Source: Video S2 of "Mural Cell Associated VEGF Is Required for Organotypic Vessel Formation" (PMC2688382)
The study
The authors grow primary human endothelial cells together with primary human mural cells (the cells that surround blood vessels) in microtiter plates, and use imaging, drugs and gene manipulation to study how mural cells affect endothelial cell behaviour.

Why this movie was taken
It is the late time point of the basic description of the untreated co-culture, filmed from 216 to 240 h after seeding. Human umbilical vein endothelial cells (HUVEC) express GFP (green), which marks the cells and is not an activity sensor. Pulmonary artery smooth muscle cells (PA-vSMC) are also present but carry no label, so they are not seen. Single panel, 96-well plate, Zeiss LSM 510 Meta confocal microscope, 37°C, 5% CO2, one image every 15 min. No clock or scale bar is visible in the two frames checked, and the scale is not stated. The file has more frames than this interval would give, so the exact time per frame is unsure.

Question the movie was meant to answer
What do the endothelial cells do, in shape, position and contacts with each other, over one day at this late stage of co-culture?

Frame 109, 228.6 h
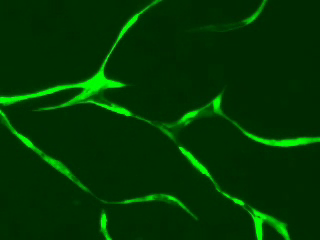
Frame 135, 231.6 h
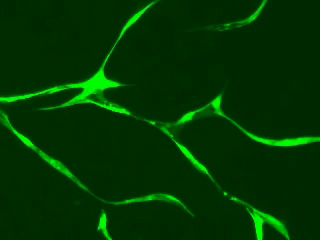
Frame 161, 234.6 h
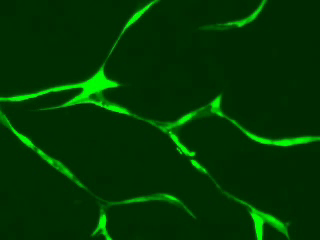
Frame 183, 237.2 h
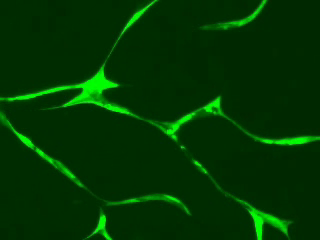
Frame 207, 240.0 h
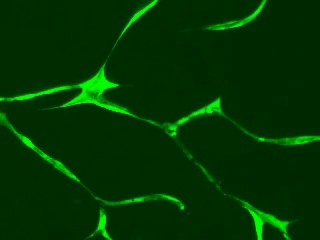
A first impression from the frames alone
Cell failure appears to move in order from neighbour to neighbour along one continuous cord. Seen: the lower cell of the beaded cord beads at about 229.6 h and loses its GFP between 230.3 and 231.0 h. Next along the path, the upper cell breaks up at about 234 h. Bright lumps then appear in the sheet from 235.1 to 235.8 h, and the cell beyond the triangular node beads from about 238 h and dims by 239.4 h. The sites follow their order along the path. The notes list these as separate losses or a cluster. Inference: a neighbour's death may pass on stress through lost junctional survival signals, gap junctions, released contents or shared loss of mural support. Against it: the bend body failed first (about 226 h) off this path, the sheet cells survive, and four events in one field can fall in order by chance.

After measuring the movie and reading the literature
No proof that cell death travels along cord
In one day-9 culture that the paper calls quiet, two adjoining vessel-lining cells on one strand break up one after the other, and in one of the two glowing debris slides into a neighbour that stays alive, but nothing shows that death itself spreads.

No test of spread could be run: there is one late field, no death reporter and no targeted killing. What follows is therefore about what the movie shows, and the cause remains open.

The claim is that failure travels along a cord through lower cell, upper cell, sheet and the cell beyond the node. Of these 4 steps, 2 are clear break-ups. The lower cell beads and its body vanishes around frame 126; the upper cell blebs at about frame 155, fragments and ends at 0.14 of its box maximum. Steady neighbours and small late drift argue against an artefact. The file holds only 69 distinct scans, so hours are unsure but order is not.

The sheet step is not a failure. Between frames 158 and 166 the upper-cell box loses 134 units and branch plus sheet gain 135, after ten steady frames, and the fragment is seen sliding into the branch point. The sheet and branch live on. The balance is approximate: pixels saturate, by frame 183 the gain is only about 47% of the loss, and the lumps dim sharply at 188-191. No such transfer was found for the lower cell, so this is 1 of 2 break-ups. A second lump, at the node, moves towards the sheet, against the supposed wave; its source is unknown. Engulfment and sliding inside a lumen or sleeve cannot be separated.

The right-hand step is damage or shape change: the cell withdraws one end and dims, but keeps 0.57 of its maximum and its outline. The bend body changed first and lies off the path, but it too keeps 0.55, so it is no firmer a death than the right cell.

Order adds little. Two deaths always lie in some order along a path; three changed bodies fall in path order in either direction one time in three. The fork, branch and sheet touch dying cells and survive. Against my reading, the two deaths are direct neighbours and the right cell changes soon after the second. A signal passed within that one pair is not excluded (about 12%).

Video S1 ends near 91 h, Video S3 is drug-treated, and the S1 search found movement, so neither tests repetition. The paper describes no observable apoptosis and a quiescent network. The nearest known result is contact-dependent endothelial death spread after a local insult; partial death in pruning vessels is known in zebrafish. What remains is a small unreported fact: this 'quiescent' field loses two cells, and one leaves debris in a living neighbour.

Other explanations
1. Death signal passed from cell to cell (about 12%). For: lower then upper, direct neighbours; contact-dependent endothelial death spread is known after a strong insult. Against: fork, branch and sheet survive, and a wave to the right cell would skip living steps; survivors could still be resistant or slow, so this does not exclude a passed signal in the one lower-upper pair.
2. Shared local stress such as mural loss or light damage (about 30%, included in the 75% above). For: several changes in one small field; mural cells unlabelled. Against: many cells under the same light stay steady. Not testable here.
3. Mechanical failure (about 10%). For: the lower cell parted from the fork at about frames 57-95 before it died. Against: contact was back by frame 110, and many scans passed before the upper cell failed.
4. Imaging artefact (about 3%). For: saturation, near-duplicate frames. Against: changes are local, neighbours steady, late drift under 1 px.

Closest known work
Nearest: PMC3402439 (passages read): after a local photosensitised insult in bEnd.3 monolayers, endothelial death spreads through contacts at about 20 um/h and stops at a scratch. Same: death reaching touching endothelial neighbours. Differs: deliberate insult, monolayer, proven by death dyes; light alone killed no cells.
PMC3795766 (passages read): 1-2 of 3-4 endothelial cells die in a pruning zebrafish vessel and others join neighbours. Differs: in vivo.
PMC6031709 (passages read): apoptosis with blebbing in 8 of 55 brain vessel prunings, debris engulfed by microglia. Differs: in vivo, specialised phagocytes.
Abstracts only: PMC3779319 (apoptosis-induced apoptosis through TNF); PMC5712531 (endothelial cells named as non-professional phagocytes).
Left as new: two unreported cell break-ups in this untreated late co-culture, with debris entering a living neighbour in one of them. Spread of death is not shown as new.

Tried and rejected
Fixed boxes missed the right-hand cell and were replaced by corrected boxes and a path kymograph. A loss detector found visible losses in the main movie but also movement. On Video S1 its first setting gave 0 events; a relaxed one gave 79 with no space-time clustering (14 close pairs seen, 13.7 expected, p=0.49), but the six strongest look like moving or retracting cells, so this is not a test of death. Beading on the left cord at 118-135 recovers and was not counted as failure. My first wording, that the apparent spread is mostly debris, was too wide: transfer is shown for 1 of 2 break-ups.

